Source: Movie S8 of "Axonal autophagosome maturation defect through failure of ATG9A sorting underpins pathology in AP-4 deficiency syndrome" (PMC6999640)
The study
AP-4 is an adaptor complex that sorts transmembrane proteins into vesicles; its loss causes a severe early-onset neurological disorder. The authors study mice lacking its epsilon subunit (ap4e1 knockout, KO) and neurons cultured from them, looking at sorting of the autophagy protein ATG9A, at autophagosomes, and at axon shape.

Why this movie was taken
It belongs to a set of long-term live recordings of growing axons from wild-type and KO cultured mouse hippocampal neurons, about 6 days in culture, used to follow axonal swellings. The printed label "KO II" suggests a second KO example; the caption gives only the movie number. Neurons were transfected with GFP, which fills the cell and shows its shape; the signal appears dark on a light background. Single panel, a small cropped field. The original recordings took one frame every 5 min for 6 h; the clock printed here runs from 0 to 45 min over 10 frames. No scale bar is visible.

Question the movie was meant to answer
How do the shape and local thickness of a KO axon change over time, and how long does any swelling last?

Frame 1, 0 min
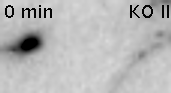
The axon of a cultured AP-4-deficient hippocampal neuron, about six days old, appears to end in this field as a compact, GFP-rich bulb. A growing axon normally keeps a thin, even shaft, with microtubules carrying membrane and organelles out to an actin-rich growth cone and carrying autophagosomes, which form mainly in the distal axon, back toward the soma. In other work, AP-4 packages ATG9A at the trans-Golgi network into vesicles bound for the periphery; without it ATG9A is held back at the Golgi, and axonal autophagosomes move less (PMC5940238), so distal axons are probably short of a factor needed to build or mature them. The recording asks whether such an axon keeps its calibre or swells, and for how long.

At the start, the thin shaft leads into a smooth, rounded bulb several times its width, and no process can be followed beyond it. Soluble GFP reports cytoplasmic volume, so much cytoplasm is gathered here, though saturation hides any internal structure. The bulb shows no spread lamella or filopodia, but wild-type growth cones in the companion recordings are just as compact at this resolution, so the shape alone cannot separate a growth cone from a terminal swelling. An onward axon too thin to detect also remains possible. The faint, beaded processes across the field probably belong to other neurites, with no visible connection to the bulb.

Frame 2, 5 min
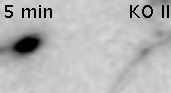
The bulb at the end of the AP-4-deficient axon enlarges backward into its own shaft while its far edge stays put. Over 5 min its saturated core lengthens by roughly a quarter and now covers part of the short stretch that had been tapered neck. The small varicosity just behind the bulb is no longer separate, so it may have merged with it, and GFP signal in the shaft farther back looks somewhat stronger. Cytoplasm is therefore probably arriving from the shaft faster than it leaves, or being redistributed locally as the neck widens. A brightness or focus change could exaggerate the size, but would not readily explain growth on only one side.

The tip makes no net advance in this interval and shows no visible filopodia. Neither fact establishes a stall: a wild-type axon in the companion recordings also rounds up for 5 min without advancing and then moves on. The bulb could be a growth cone gathering cytoplasm during a pause or a swelling at the axon's end. Whether stalled organelles or a local microtubule defect lie beneath it cannot be told from a cytoplasmic fill.

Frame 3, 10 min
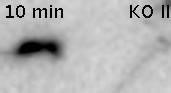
The AP-4-deficient axon now pushes cytoplasm forward. A second GFP-rich lobe has formed beyond the old bulb, joined to it by a narrow waist, making the saturated region more than half again as long as at 5 min. The rear edge moves only about as far as the neighbouring neurites do, so that shift is probably field drift, whereas the new lobe extends well beyond it.

The original bulb becomes slimmer by about a quarter, and the shaft behind it is thinner and fainter, so the lobe was probably filled at least partly from cytoplasm already stored there. Actin-driven protrusion followed by cytoplasmic filling could do this, as could a bolus moving into an onward axon previously too thin to detect. Either way, the ending is active and changes shape within minutes; wild-type growth cones in the companion recordings also advance by putting out a forward lobe that then fills. No filopodia are resolved, and the fill cannot show whether microtubules or organelles enter the new lobe.

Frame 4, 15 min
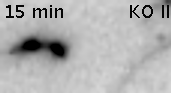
The AP-4-deficient axon divides its single swelling into two, with cytoplasm continuing to shift forward. The distal lobe enlarges, its leading edge advances by nearly half the lobe's length, and it bends to one side. Meanwhile the older bulb shortens to a rounder core and the waist between them lengthens and dims. That neck still contains GFP, so the lobes remain joined rather than fragmenting. The small drift of the neighbouring neurite runs opposite to the bend and cannot account for the separation.

This supports redistribution of stored cytoplasm over new supply alone, although saturation prevents a volume balance. The distal lobe may be a compact, advancing growth cone whose trailing region narrows into shaft, leaving the older bulb as an axonal swelling. A bolus entering a previously undetectable onward axon remains possible. The shaft just behind the older bulb now stands out as a tapered wedge, but its total GFP signal has not risen; the bulb's dense rear has drawn forward off it, so nothing here requires a backward flow.

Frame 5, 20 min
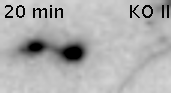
The distal lobe of the AP-4-deficient axon now travels forward as a compact, filling unit, leaving a thinner stretch of axon behind it. Its leading edge advances by roughly one lobe length, about twice the previous step and far more than the slight drift of the neighbouring neurite. The lobe also grows and rounds up, while the older bulb shrinks, mostly from its rear, and the wedge of shaft behind it fades to less than half its signal. Cytoplasm is therefore probably still draining forward.

The link between the lobes more than doubles in length and dims, yet still carries GFP, so the axon remains continuous. Such thinning behind a moving front fits a growth cone consolidating new shaft. A bolus moving along an undetectably thin axon fits too: in other hippocampal cultures, actin-rich, growth-cone-like waves travel down existing neurites (PMC4805541). No filopodia or process ahead of the lobe is resolved to decide between them.

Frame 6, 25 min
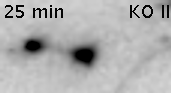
The AP-4-deficient axon keeps its front moving while the older swelling stays anchored behind it. Allowing for the backward drift shared with the neighbouring neurite, the distal lobe advances by roughly three-quarters of its length, somewhat slower than the previous step, and the older bulb hardly moves. That bulb also stops shrinking: its dense core is, if anything, slightly larger, so the net forward drainage seen up to 20 min has probably slowed or stopped, although saturation could hide a smaller loss.

The lobe changes from rounded to angular, with one corner drawn out obliquely ahead. Local actin-driven protrusion would explain this, favouring a compact growth cone or growth-cone-like wave over a passive bolus, but no filopodia are resolved. The link stretches by about three-quarters and becomes very faint, so little cytoplasm remains in it; continuity is likely but now harder to verify. Behind the older bulb, the shaft's wedge has also thinned, leaving a small, faint varicosity. The original swelling has therefore persisted for 25 min, its dense core about two-thirds of its starting area.

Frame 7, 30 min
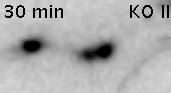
The distal lobe of the AP-4-deficient axon moves ahead by splitting into a front and a trailing part, much as the original bulb did at 10 to 15 min. Its leading edge advances nearly one former lobe length, far more than the slight drift of the neighbouring neurite. A dense new front forms, while the part left near the lobe's earlier position falls below saturation, so cytoplasm is probably emptying from rear to front.

The front bends away from the corner seen at 25 min, so that corner did not set the direction of advance. Brief protrusion, withdrawal and turning suit a motile growth cone or growth-cone-like wave better than a passive bolus, though no clear filopodia or onward axon are resolved.

The older bulb stays anchored and its dense core enlarges by about a fifth, mostly rearward, so net drainage has ended and a little cytoplasm is probably collecting there again. It has now lasted 30 min, and the link ahead of it is barely detectable.

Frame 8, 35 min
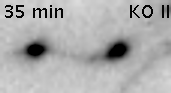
The distal lobe of the AP-4-deficient axon completes its move by gathering its cytoplasm into the front and leaving only thin axon behind. The trailing part, dense at 30 min, is now a faint varicosity displaced no farther than the drift shared by the older bulb and neighbouring neurite, so it probably emptied in place rather than being carried along. The front is correspondingly larger, and its leading edge advances by a little over half its new length after allowing for drift, again turning obliquely. A second lasting swelling was therefore not left here; that local thickening came and went within about 5 to 10 min.

A thin, GFP-containing strand can again be traced between older bulb and lobe, strengthening the case for continuity. Repeated extension and rear emptying suits actin-driven advance of a compact growth cone or growth-cone-like wave, possibly with rear contraction, but the fill cannot identify the force.

The older bulb keeps its size and place, now persisting for 35 min; what anchors it remains unknown.

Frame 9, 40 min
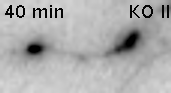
The distal lobe of the AP-4-deficient axon keeps advancing and turns more steeply to the same side, stretching from a broad oval into a slender wedge. Its leading edge moves by roughly three-quarters of the lobe's previous length, far beyond the slight drift of the older bulb. Its rear draws out into a tapering tail with a small bead, where the lobe's body lay at 35 min, so cytoplasm is again probably moving forward while the trailing part narrows into shaft. This repeats the extension and rear-thinning cycle, and the continued steering favours a compact growth cone, though a wave along an existing axon remains possible. The link is now traceable across ground where no process stood out before the lobe passed, which also fits newly laid axon better than a wave.

The older bulb stays anchored but its saturated area falls by nearly half. The front's saturated area falls almost as much and the link looks sharper, so a shared focus or brightness change probably contributes, and renewed drainage is uncertain. The continuous link carries a faint varicosity nearer the bulb than the one at 35 min; whether it moved backward or formed anew is unclear. The original swelling has lasted 40 min.

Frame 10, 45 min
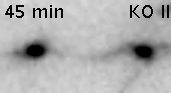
The distal lobe of the AP-4-deficient axon abandons its last heading and swings toward the opposite side, rounding up from a slender wedge. Its leading edge gains roughly one present lobe length along the axon, far more than the older bulb's slight drift. The region of the 40 min tip is empty and the trailing link bends below it, so that protrusion was withdrawn rather than consolidated into shaft. Such reorientation again favours a growth cone or growth-cone-like wave over a passive bolus. The lobe now lies over the path of the neighbouring neurite, so it may have met and responded to it, though contact cannot be told from overlap. A strand just ahead lies near that neurite's earlier course but is clearly stronger; it may be a new process from the lobe.

The older bulb regains the size it lost at 40 min and its rear wedge darkens, so any drainage then was at most transient; this frame's softer focus may contribute. Local thickenings in the link fade within minutes, whereas the original swelling lasts all 45 min and ends near its starting size. In the two wild-type companion recordings, similar compact fronts advance but the thickenings they leave vanish within about 10 min. The advance therefore looks normal, and the persistent swelling is the candidate effect of AP-4 loss, though so few axons cannot prove it.

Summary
An axon grows by sending cytoplasm, membrane and organelles into an advancing tip, while the shaft behind narrows around its microtubules. GFP fill reports only the resulting cytoplasmic shape. In this AP-4-deficient axon, a dense bulb ended the visible shaft at 0 min and lengthened backward by 5 min. A second lobe emerged ahead of it at 10 min. By 15 min the two were separating, joined by a thinning neck, as cytoplasm probably drained from bulb to lobe.

From 20 to 45 min the lobe moved on, ending about five bulb lengths beyond its 10 min position. It repeatedly drew out, emptied its rear (30–35 min) and changed direction (40–45 min), leaving thin, GFP-containing axon where none had been detectable. It was probably a compact growth cone: wild-type axons in the companion recordings advance in the same form. A growth-cone-like wave is less likely but not excluded. The older bulb stayed anchored, shrank to its smallest at 20–25 min, then regrew apart from a dip at 40 min that was probably partly focus. It ended near its starting size, though smaller than its 5 min peak.

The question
The movie answers this partly. The KO axon's calibre is strongly uneven and changes within one 5 min interval: one bulb (0 min) becomes two joined lobes (10 min), then two dense bodies linked by thin axon (25, 35 and 45 min). The anchored swelling lasts at least 45 min. It is present in the first and last frames, so its full lifetime is unknown. Local thickenings behind the moving lobe fade within about 5–10 min. The lobe itself is probably a growth cone rather than a swelling. In the companion recordings, two wild-type axons advance without keeping such a bulb, the thickenings they leave fading within about 10 min, whereas the other KO axon keeps a smaller anchored bulb for at least 40 min. This points to persistence, not formation, as the difference. Saturation prevents volume measurement, and two axons of each kind, chosen as examples, cannot prove an effect of AP-4 loss.

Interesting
First, the moving lobe arises directly from the swelling (5–15 min). The swelling may be what remains when a paused growth cone resumes advance and fails to empty completely. The sequence is clear but its meaning is uncertain; imaging F-actin and microtubule plus ends with a cell fill would separate this from a wave along an existing axon.

Second, the bulb stays in place and partly refills after 20–25 min although its neighbouring shaft remains thin. Adhesion, stalled organelles or disorganised microtubules could hold it. In other work, swellings in AP-4 ε KO mouse brain hold packed membrane cisternae, mitochondria and autophagosome-like organelles, and some contain lysosomes (PMC5940238), but whether this young swelling does is unknown. I am confident of the persistence, not the cause. Unsaturated imaging with lysosome, mitochondria and ER markers, followed by electron microscopy of the same axon, would test this.

Third, the lobe advances by front extension and rear emptying, with one protrusion withdrawn between 40 and 45 min, as it came to lie over a neighbouring neurite. Wild-type fronts show the same extension and emptying, so that cycle probably does not need AP-4. Rear actomyosin contraction could push cytoplasm forward; this is a guess. Faster imaging with mild myosin II inhibition, in wild-type and KO axons, would test it, and would show whether the remnant bulb is where contraction fails.

